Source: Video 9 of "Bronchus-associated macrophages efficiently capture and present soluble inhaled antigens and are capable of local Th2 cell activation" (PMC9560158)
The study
The authors use two-photon microscopy of thick, precision-cut living lung slices from fluorescent reporter mice, with flow cytometry, to compare macrophages and dendritic cells near the airways: where they sit, how they take up inhaled material and how they move.

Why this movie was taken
It is part of the tests of cell behaviour around lung lymphatics after an inflammatory stimulus. The mouse was given LPS intranasally 3.5 h before the lung was removed; slices were then imaged over the next few hours before this recording. Green: CX3CR1-GFP, bright in the interstitial macrophages under study. Red: Prox1-tdTomato, marking the lymphatic vessel. Blue: collagen, by second harmonic generation. Single merged panel, rendered from a 32 µm z-stack. The printed clock (hh:mm:ss) runs from 00:00:00 to 00:20:41; the methods give one z-stack every 30 s for time-lapses in general. Scale bar 40 µm.

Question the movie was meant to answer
How do the CX3CR1-GFP cells behave over time, in position and shape, relative to the nearby lymphatic vessel?

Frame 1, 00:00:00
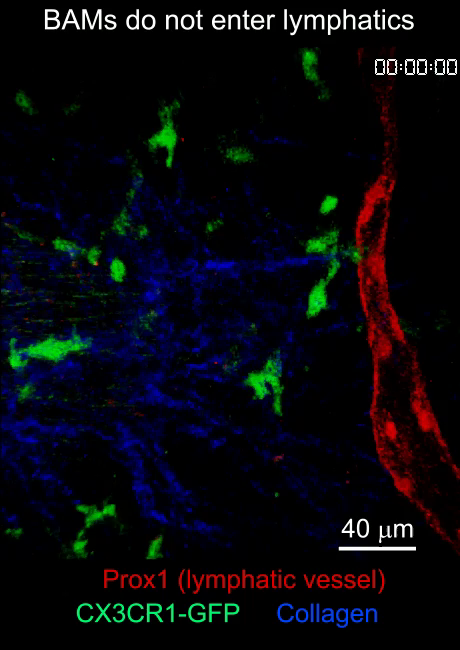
The tissue is the connective tissue near an airway, where CX3CR1-GFP interstitial macrophages live among collagen fibres close to a lymphatic vessel. Prox1, the transcription factor that maintains lymphatic endothelial identity, drives tdTomato in the vessel wall. The wall appears as two edges around a dark lumen, with brighter patches that are probably endothelial cell bodies or nuclei. Such vessels drain fluid and carry migrating leukocytes to the lymph node. In other work, dendritic cells activated by LPS raise CCR7, follow CCL21 to lymphatics and squeeze in between endothelial cells. The movie asks whether these macrophages do likewise, or stay as tissue sentinels, hours after inhaled LPS.

At this starting point the GFP-bright cells are scattered singly through the matrix, and none has its body clearly inside the lumen. Many are branched, with blunt arms, a shape suited to sampling their surroundings; a few are compact and could be rounded macrophages, cells cut by the imaged volume, or CX3CR1-positive monocytes. A small group lies within about 30 µm of the vessel, and one thin GFP-positive extension reaches its wall. In a projection of 32 µm depth, that could be contact or mere overlap. One frame cannot show whether any cell is migrating.

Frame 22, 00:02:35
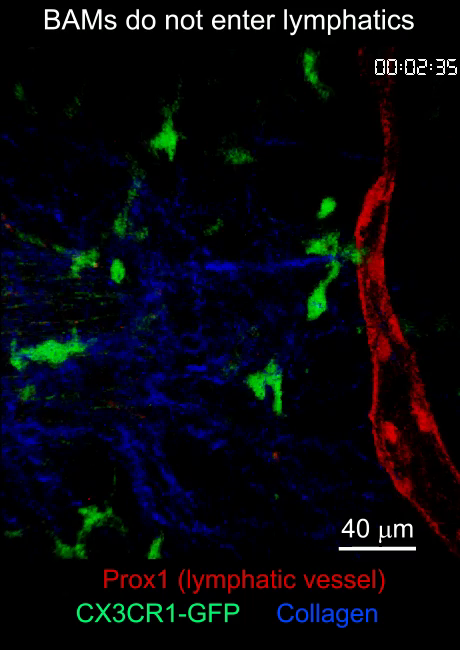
Over these two and a half minutes the GFP-bright cells remodel their arms while most bodies keep their places among the collagen fibres, which suggests local sampling more than travel. The upper branched cell draws in its lower arm, and the one between it and the vessel loses part of its upper fringe. Such changes probably reflect actin-driven protrusion and retraction.

The largest shift is far from the lymphatic. Two linked GFP patches draw together, mostly within the first minute, as the outer patch shrinks and the inner one broadens. This is probably one cell pulling its cytoplasm about 10 µm toward an end that stays put, though two touching cells remain possible.

Beside the vessel, the group holds its position and the extension toward the Prox1-positive wall persists, slightly more distinct. Its persistence makes a stable process more likely, but not proven contact. No cell body crosses the wall, though this is too short to rule out slow entry.

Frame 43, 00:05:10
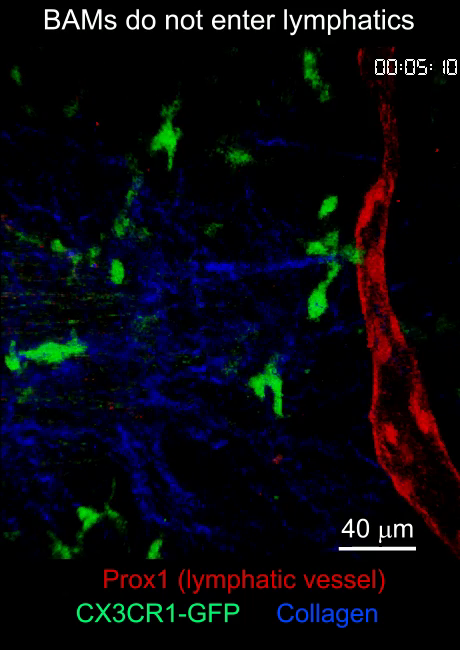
The macrophages keep reshaping while staying put, with arms growing and withdrawing around bodies that hardly move. The upper branched cell pushes its lower arm back out by about 4 µm, reversing its earlier retraction, as expected of a cell repeatedly probing its surroundings. The large elongated cell far from the lymphatic swells its outer end into a rounder lobe. It keeps its short side arms, the inner one only dimming in the last half minute or so.

The biggest change is beside the compact oval cell, where a broad GFP patch separates into small clumps, mostly within the first half minute or so, and then stays that way. Probably one macrophage moved cytoplasm into its ends and thinned in between; two cells parting, or part of a cell leaving the imaged depth, would look similar.

At the vessel, the group barely shifts and its process still reaches the Prox1-positive wall. Five minutes of persistence favours a stable association, but overlap in depth remains possible. No body enters the lumen.

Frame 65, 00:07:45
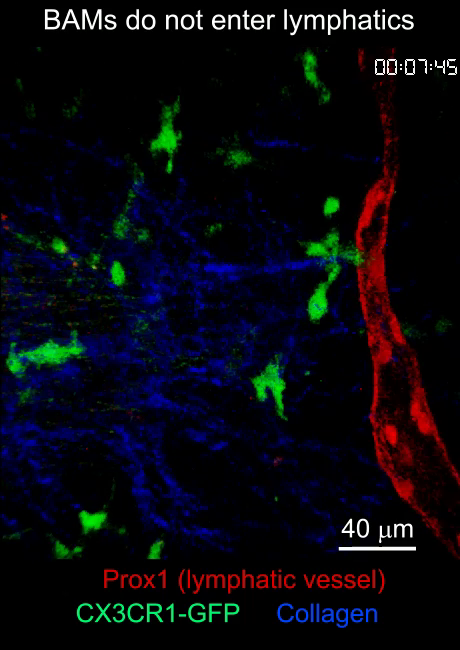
The macrophages keep remodelling in place, and the clearest case is the branched cell in the lower part of the tissue, far from the lymphatic. It loses the arm, roughly 10–15 µm long, that pointed toward the vessel. Most of that arm's GFP signal fades within about half a minute, and the body then becomes compact and bright, with only a faint thin strand left nearby. Fast actomyosin-driven retraction into the body probably explains this, though the arm could also have emptied into a thin remnant or left the imaged depth.

The forked cell between it and the vessel slims and tapers its longer arm without leaving its site. The large elongated cell sends its dimmed inner side arm back up, reaching a peak about a minute and a half into the interval, and has already begun to shorten it again. Loss and growth therefore go on side by side.

Beside the vessel, the small cell above the group rounds up from an oval and shifts by only about 2 µm. The process still reaches the Prox1-positive wall, yet no body follows it into the lumen, which fits sampling at the vessel better than entry.

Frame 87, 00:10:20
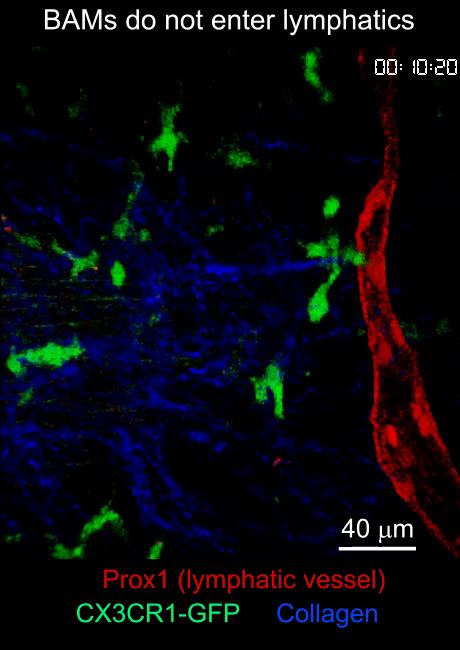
The macrophages far from the lymphatic move cytoplasm between their own ends, and this remodelling is reversible. The lower branched cell, compact after losing its arm, first narrows and tilts over about a minute and a half. It then stretches into a curved band about 20 µm long, gaining most of the new length within about half a minute. It extends toward the side where the arm was lost while its other end trails back. Regrowth is therefore about as fast as the loss was, which suggests cytoplasm flowing into a path that was still open, such as the thin strand, more than slow building of a new protrusion. It also shows that the earlier rounding was temporary, not a lasting change of state. The large elongated cell meanwhile withdraws its inner side arm.

Beside the compact oval cell, the outer of the two clumps fades as the inner one spreads into a branched patch, with a thin strand left between them. This supports one cell shifting its contents over two cells parting, though movement in depth could contribute.

Near the vessel, the group keeps its place and its process still reaches the Prox1-positive wall, now ending in a slightly more compact tip. No body follows it into the lumen.

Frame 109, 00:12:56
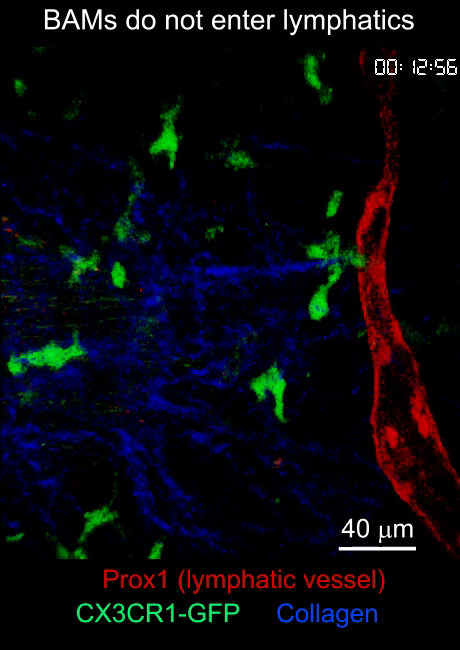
The macrophages go on changing shape within their own territories, now including the small cell beside the vessel group. Having rounded up earlier, it stretches over the last minute or so into a narrow rod about 13 µm long, roughly parallel to the nearby vessel wall. The stretch is one-sided: the end toward the narrow part of the lymphatic advances about 4 µm while the rear barely moves, so the centre shifts by 2–3 µm. The cell has polarised along the wall, which could be a step of crawling or a protrusion that is later withdrawn. Its gap to the wall stays about 12 µm.

The forked cell lifts and spreads its shorter arm away from the longer one, while its body stays put. The lower branched cell begins to shorten as its vessel-side arm and trailing limb thin, though it still spans nearly 20 µm. The large elongated cell loses its outer side arm while the inner one rises again. Such alternation probably reflects shifting balances of actin protrusion and myosin contraction.

The process at the Prox1-positive wall persists at almost 13 minutes with no body following it, which strengthens the case for a stable association and weakens, but does not exclude, slow entry.

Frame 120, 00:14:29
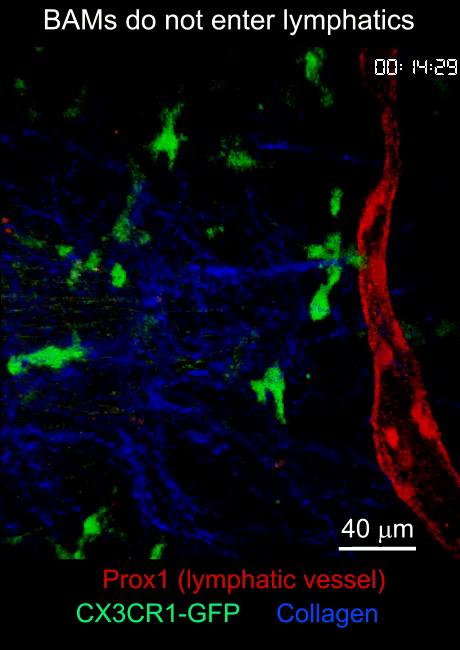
The macrophages keep rearranging their arms within fixed territories, and the lower branched cell now completes the shortening that was only partial at the last note. Its broad, roughly 10 µm arm on the vessel side narrows and then mostly fades within about a minute, while the body becomes compact and bright with a short limb at the opposite end. Cytoplasm has probably been pulled into the body by actomyosin contraction. The thin strand above it also breaks up, leaving a faint spot, perhaps a retracting process or one leaving the imaged depth.

Beside the compact oval cell, the branched patch opens into separate GFP clumps. Given its earlier splitting and merging, thinning of one cell's connections seems likelier than division into fragments.

At the lymphatic, the rod-shaped cell turns to lie closer to parallel with the wall and edges another 2 µm or so in the direction in which it stretched. It is now about 5 µm from its starting site relative to the surrounding tissue, so slow crawling along the vessel becomes possible. It comes no closer to the wall. The group keeps its process there and still no body enters the lumen, so activity in the arms remains uncoupled from travel toward the vessel.

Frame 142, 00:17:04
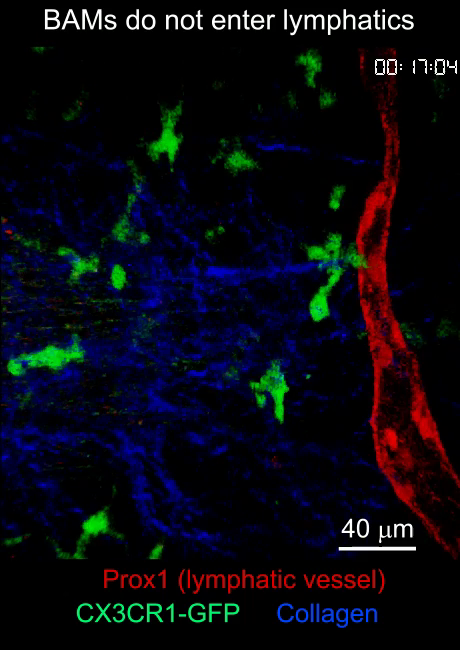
The macrophages are still reshaping in place, and the clumps beside the compact oval cell now rejoin into one branched patch, within about a minute and a half. Repeated splitting and merging at one site strengthens the view that this is a single cell whose connections thin and refill. Farther up, the elongated cell near the narrow part of the lymphatic does the opposite: its body dims and breaks into two GFP patches, probably by similar thinning, although part of it could have left the imaged depth.

The forked cell changes mostly in the last minute. Its shorter arm thins and becomes ragged, a small protrusion appears on the side facing the vessel, and GFP in its upper body turns patchier, while the longer arm keeps its place. Withdrawal, brief thinning or a slight shift in depth could each explain the arm. The bud is only a few micrometres long, too small to indicate travel toward the lymphatic.

Beside the vessel, the rod-shaped cell draws up its rear by about 3 µm and its centre follows, still parallel to the wall and no nearer to it. Rear retraction after front extension is how a crawling cell advances. The group holds its position and its process still meets the wall in projection, with no body following after 17 minutes.

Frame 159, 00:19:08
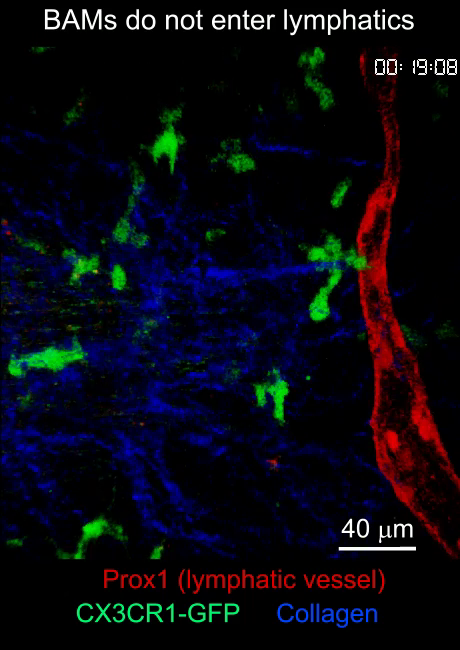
The macrophages keep redistributing cytoplasm within fixed territories, and several arms that were thinning or lost now come back. In the forked cell, the ragged shorter arm fills within half a minute, turns ragged again about a minute later and ends as a blunt limb beside the longer one, while the patchy upper body narrows. This flickering suggests an arm that thins and refills, not one being withdrawn. The lower branched cell, compact after its last retraction, sends a fainter arm of roughly 10 µm back toward the vessel side, mostly in the last half minute, starting a third cycle of extension.

Farther up, the two GFP patches near the narrow part of the lymphatic become joined again by a bridge. Because they were one body before they parted, this is probably one cell refilling a thin connection.

The rod-shaped cell lengthens and tilts its upper end toward the vessel, and both its ends shift about 2 µm farther along the wall, mostly in the last half minute. The gap to the wall stays near 12 µm, so this is slow movement beside the vessel more than an approach. The process at the Prox1-positive wall persists past 19 minutes, and still no body enters the lumen.

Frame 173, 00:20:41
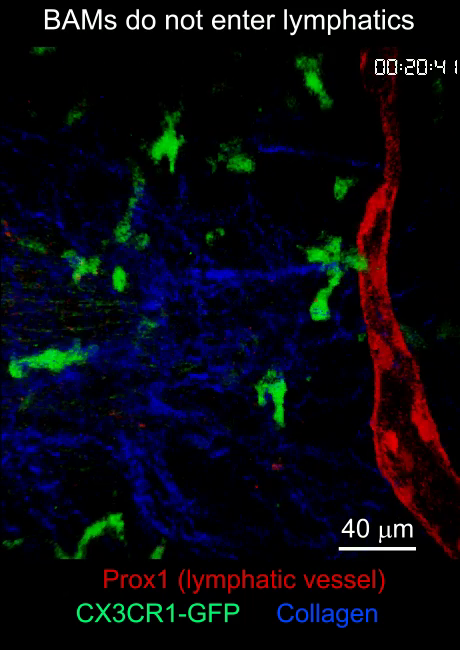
Most macrophages end the recording as they began, reshaping without leaving their sites, but the small cell beside the vessel group relocates. Its rear draws in by about 2 µm within half a minute and its front then advances, so its centre moves between 4 and 5 µm in a minute and a half, roughly 3 µm/min, its fastest stretch. It ends as a wedge some 15 µm from where it began, beyond the group and along the vessel. Its gap to the wall remains about 12 µm, so it crawls beside the lymphatic without approaching it. For comparison, CX3CR1-GFP interstitial cells in explanted lungs move slowly, at a couple of micrometres per minute (PMC4521583).

The lower branched cell completes its third extension: GFP fills the faint vessel-side arm, mostly within the first half minute, and the cell becomes a curved band. Near the narrow part of the lymphatic, the two bridged patches condense into one elongated body over about a minute, which favours a single cell.

The process at the Prox1-positive wall lasts to the end, and no cell body is seen entering the lumen in almost 21 minutes. This fits resident sentinels sampling locally, unlike the lymphatic-homing dendritic cells known from other work. Slower or later entry, or effects of lost lymph flow in a slice, cannot be excluded.

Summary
CX3CR1-GFP interstitial macrophages sit among collagen fibres beside a Prox1-positive lymphatic and, hours after LPS, remodel their arms while mostly keeping their sites. The lower branched cell cycles most clearly: it loses its vessel-side arm by 07:45, stretches by 10:20, shortens by 14:29 and extends again by 20:41. Actin protrusion and actomyosin contraction probably drive this. Beside the compact oval cell, GFP clumps separate by 05:10, rejoin by 10:20, part by 14:29 and rejoin by 17:04; the elongated cell near the narrow part of the vessel also splits and rejoins. Thin bridges probably link parts of single cells. The forked cell's shorter arm flickers in the same way after about 16:30.

At the vessel, the group stays put, and its process meets the wall in projection throughout. The process, faint at the start, fills and broadens within the first five minutes. Later brightening is shared by its cells and by collagen and the vessel, so it need not mean stronger contact. The small cell above the group rounds, elongates and ends as a wedge, and its body moves about 15 µm relative to the tissue, some 11 µm of it after 12:56. It crawls along the vessel, front first and rear following, at about 1.4 µm/min on average over that later stretch, and stays about 12 µm from the wall.

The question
The CX3CR1-GFP cells change shape repeatedly, mostly without changing site, and no cell body is seen crossing into the lymphatic lumen in almost 21 minutes. Comparing 00:00:00, 12:56 and 20:41 shows this best; a shared shift of about 5 µm in cells, collagen and vessel is tissue drift. The exception is the small perivascular cell, which moves along the wall and remains outside it at 20:41. The process at the wall persists, but projection cannot separate contact, insertion and overlap.

In the companion Video 8, CD11c-YFP dendritic cells move inside a Prox1-positive vessel, and one at the vessel's edge passes into it within about 14 minutes. Entry is therefore possible in such slices, although LPS timing and imaged depth differ. The movie answers position and shape clearly for this short window, but whether these cells ever enter lymphatics only partly: one vessel, no dendritic cells labelled in the same field, and possibly no lymph flow.

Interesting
1. The process at the vessel fills early (00:00:00 to 05:10), persists to 20:41 and lies near the end of a collagen bundle running toward the wall. It could be an adhesive or sampling contact guided by matrix. Persistence is clear; contact and guidance are uncertain. Single optical sections, electron microscopy and integrin blockade would test this.

2. The small cell near the wall relocates while its neighbours stay, at a nearly constant distance from the vessel. It could be a macrophage patrolling along the vessel, or a CX3CR1-positive monocyte, dendritic cell or NK cell. Its area, about 55–75 µm², resembles that of small interstitial monocytes in explanted lungs, and small round CX3CR1-GFP cells there were thought to be NK cells (PMC4521583). I am confident of the movement, but not of the cell type or cause. Three-dimensional tracking, then staining for macrophage, monocyte, dendritic and NK cell markers, would test this.

3. The lower branched cell lost its arm within half a minute (05:10 to 05:41), and regained it about as fast twice (just before 10:20 and after 19:08), always on the same side, where faint strands remained. Cytoplasm may drain from and refill a lasting thin process, so that arms reopen without being built anew. Confidence is low, from one cell seen in projection. Faster imaging with membrane and actin reporters, and myosin II or Arp2/3 inhibitors, with and without LPS, would test this.

